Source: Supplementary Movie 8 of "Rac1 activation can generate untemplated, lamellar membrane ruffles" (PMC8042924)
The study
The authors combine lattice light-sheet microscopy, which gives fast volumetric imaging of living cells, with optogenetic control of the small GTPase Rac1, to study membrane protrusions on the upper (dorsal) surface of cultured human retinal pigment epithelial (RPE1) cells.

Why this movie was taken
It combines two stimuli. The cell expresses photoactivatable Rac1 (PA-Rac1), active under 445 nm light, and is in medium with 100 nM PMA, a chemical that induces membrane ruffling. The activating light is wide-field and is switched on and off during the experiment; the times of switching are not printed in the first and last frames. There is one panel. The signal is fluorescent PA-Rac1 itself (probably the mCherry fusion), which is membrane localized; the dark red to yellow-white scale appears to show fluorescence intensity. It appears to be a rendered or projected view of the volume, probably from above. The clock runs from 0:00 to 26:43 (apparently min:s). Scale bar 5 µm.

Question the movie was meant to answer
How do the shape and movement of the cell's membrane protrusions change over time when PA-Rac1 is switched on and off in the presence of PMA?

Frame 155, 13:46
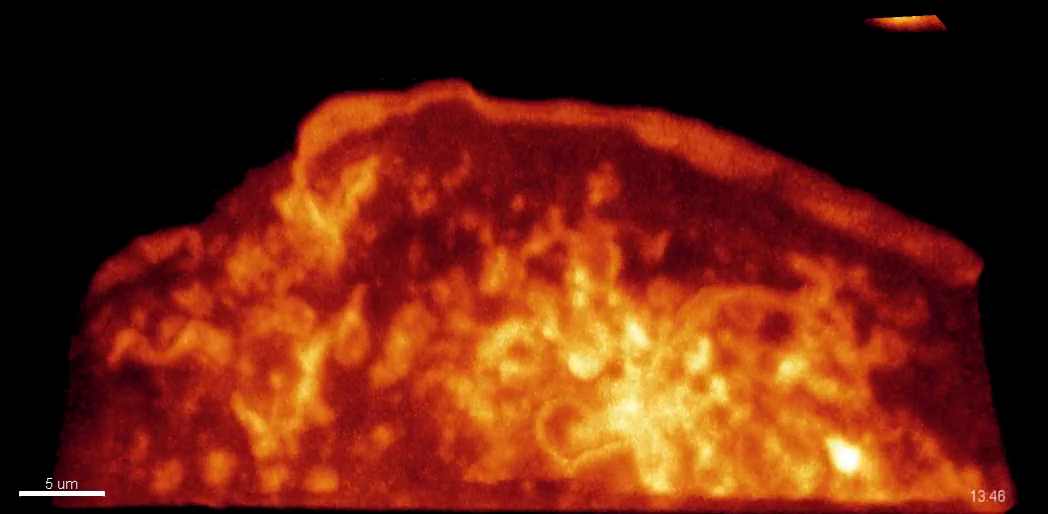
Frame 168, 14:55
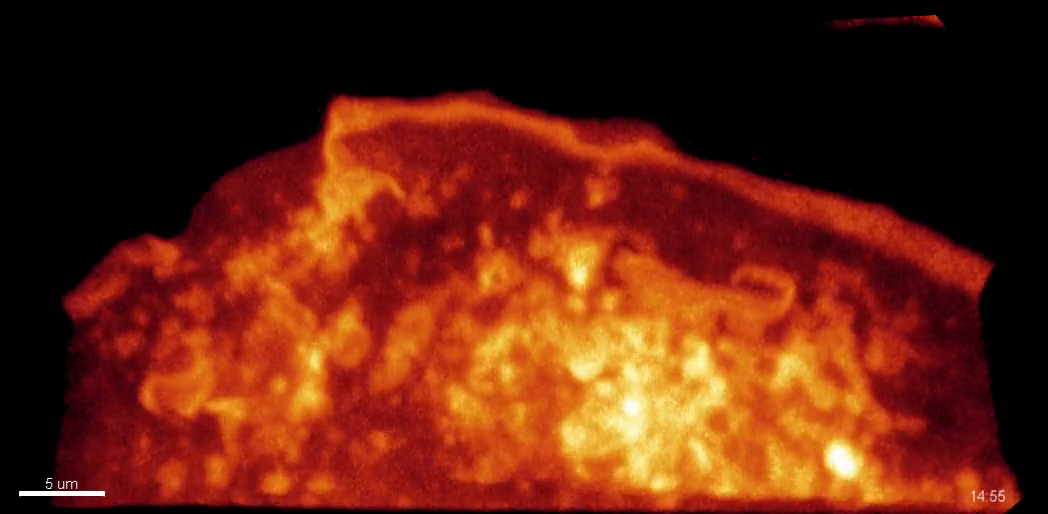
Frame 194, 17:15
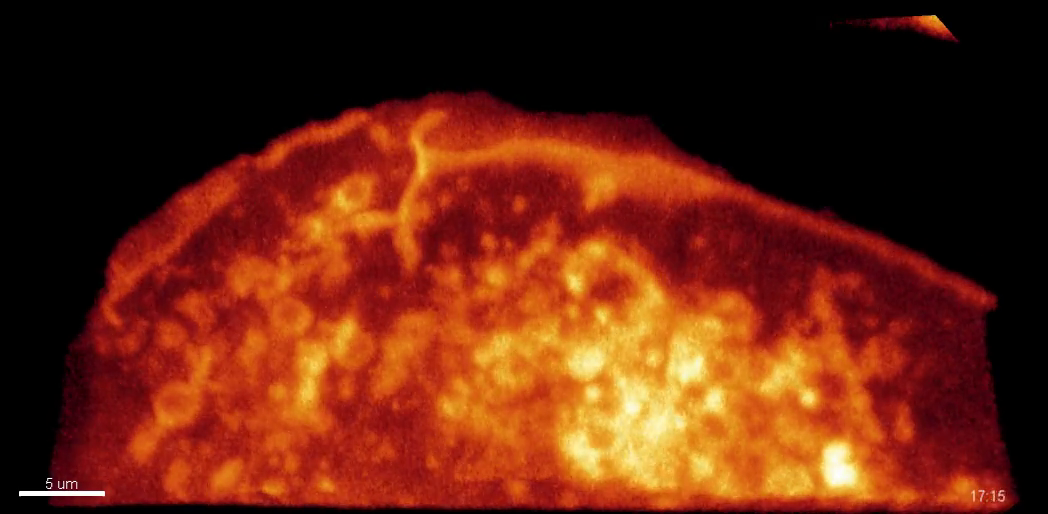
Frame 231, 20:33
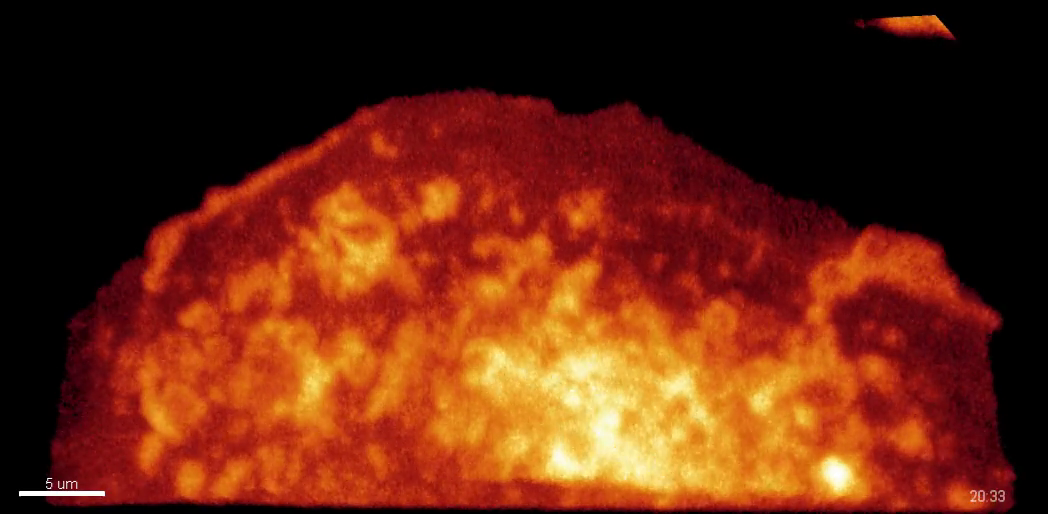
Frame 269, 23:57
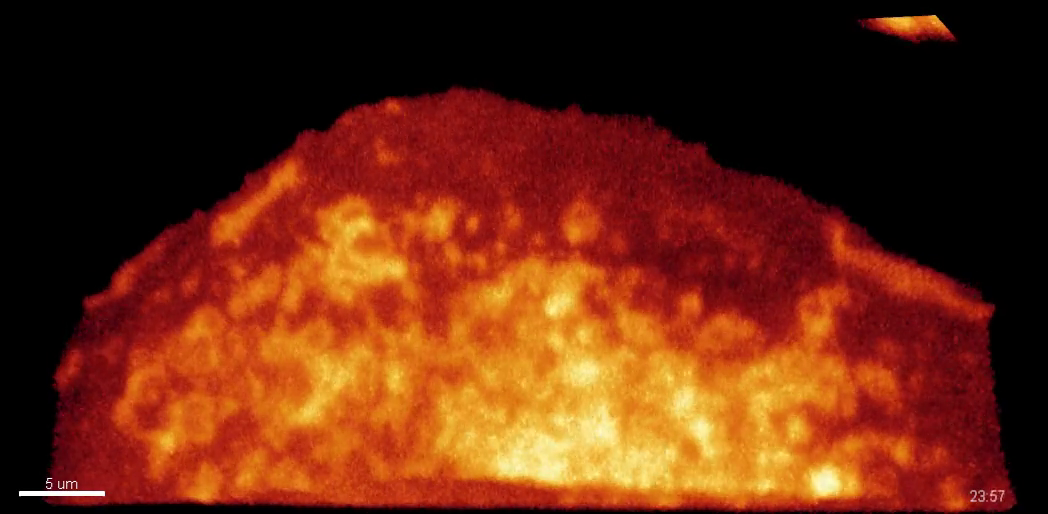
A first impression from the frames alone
A continuous ruffle snaps and its free end recoils along the margin with a swollen tip. At 17:31 the ruffle is continuous. After it splits (about 17:47), the longer end draws back roughly 9 µm along its own axis by 18:19, then slows, ending in a thick club. Fast-then-slow retreat and a bulky tip suggest a fold holding tension along its length, as a cut elastic cable would, rather than simple fading in place. A short faint remnant in the vacated path argues that part was dismantled locally, so both may occur. Ruffles are usually discussed as sheets pushed outward, not as tensed cables.

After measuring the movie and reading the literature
A split cell ruffle withdraws and fades
In one cell, about three minutes after the Rac1-activating light goes off, a long membrane fold splits and its long piece withdraws 15-17 µm in about 83 s while fading rather than piling up signal at its tip; the source paper already reports the split and recoil.

The tests that would decide the mechanism, cutting an intact ruffle and blocking myosin II, cannot be run on these movies, and there is one event in one cell. What can be said is descriptive.

After the activating light goes off, the long ruffle behind the margin breaks and its longer piece withdraws. It is whole at frame 198 and open at 199; 17:47 is a repeated image. The event is not new: the authors write that splitting and 'subsequent recoil of the split ruffle' follow light-off, attribute such behaviour to contractile forces, and cite this movie.

Movie 10 proved to be the same recording from above: outside debris flickers identically (r = 0.95 at zero lag) and the gap opens at volume 175 in both. It prints the light state: off at about 840 s, gap at 1035 s. It measures better but is not a replicate.

From above, the end travels 15-17 µm in about 83 s, depending on the criterion, and an exponential with a time constant near 34 s beats a line. That favours the reader. But the fastest step is the fifth after the break, when a strand is left behind, and the main view does not separate the fits. The speed curve is suggestive, not diagnostic.

The signal budget leans the other way. If a tensed fold gathered itself up, signal should build at the tip. Instead the stump loses 43-47% of its excess by frame 300 (53-56% after normalisation) and at least 79% by frame 310, while the 5.5 µm behind the end stays flat (3067 to 3232) and then falls. The interior reference stays within 10%. The thick club is not made by the retreat: it appears as the ruffle tips inward before the gap, and at first its brightest point stays near 24 µm while the end moves up to it.

Several measurements go against pure loss. The bright zone later travels to 30-35 µm, signal ahead of the end rises from 18 to 71, and the last piece folds into a loop. The short stump shortens and briefly brightens before fading. The label is PA-Rac1 itself, so vanishing signal need not mean vanishing membrane.

I infer progressive loss from the free end plus some pull or inward collapse, about 50%; contraction with disassembly 30%; pure elastic recoil 15%. The authors saw no myosin IIA enrichment in such ruffles, and a published model contracts dorsal ruffle rings without contractility.

The five movies opened gave 0 independent repeats. Left over from the source paper is a speed and a signal budget for one event.

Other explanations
(1) Tensed cable recoiling elastically. FOR: tau ~34 s in the top view; bulge travels; local signal rises ahead of the end; authors infer contractile forces. AGAINST: fastest step is not the first; no gain in the tip window; large signal loss; swelling before the gap; main view shows no preferred exponential. Pure form 15%. (2) Lengthwise contraction by a motor or membrane tension with simultaneous disassembly. FOR: same travel, final folding. AGAINST: no motor marker here; authors detected no MyoIIA enrichment in PA-Rac1 ruffles. As dominant cause 30%. (3) Viewing effect: the sheet rotates or sinks out of view. FOR: tipping explains pre-gap broadening. AGAINST: both projections show the gap and retreat; two views of one volume are not independent data. 5%. (4) Bleaching, repeated frames, drift: repeats removed, interior reference within 10%; not the cause.

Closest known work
Nearest: PMC8042924 (opened, the source): same event, same reading (split, recoil, contractile forces); what is left as new is only a speed and a signal budget for one event. PMC5481797 (opened, passages): circular dorsal ruffle contraction as an actin front needing no mechanical contractility, myosin IIb unnecessary; supports a no-tension rival, but concerns rings. PMC8355319 (opened, passages): lattice light-sheet macropinocytosis; ruffles that fail to seal retract under PI3K inhibition; no split-end recoil in passages read. PMC4029798 (opened, passages): lamellipodia retract on PA-Rac1 deactivation; edge, not ruffle end. PMC8203412 (opened, passages): PA-Rac1 deactivation lets macropinocytic cups close or collapse into tubules; no split linear ruffle.

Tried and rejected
Main-movie kymograph alone: fits equal, so Movie 10 was used. Scale-bar searches in checks missed the bar; found in a check. The brightness patch of a check drifted 87-119 because the ruffle lies close; replaced by an interior median. The short stump as a second test: it shortens, brightens briefly at ~4 µm on the main axis (102, 117, 120 at frames 197, 198, 199) and fades (69, 44, 23 at frames 287, 293, 298 in Movie 10), but it leaves the top of the Movie 10 window, so it does not decide. Movie 9 as a third view: match not established. Searches for laser-cut ruffles returned none by title.

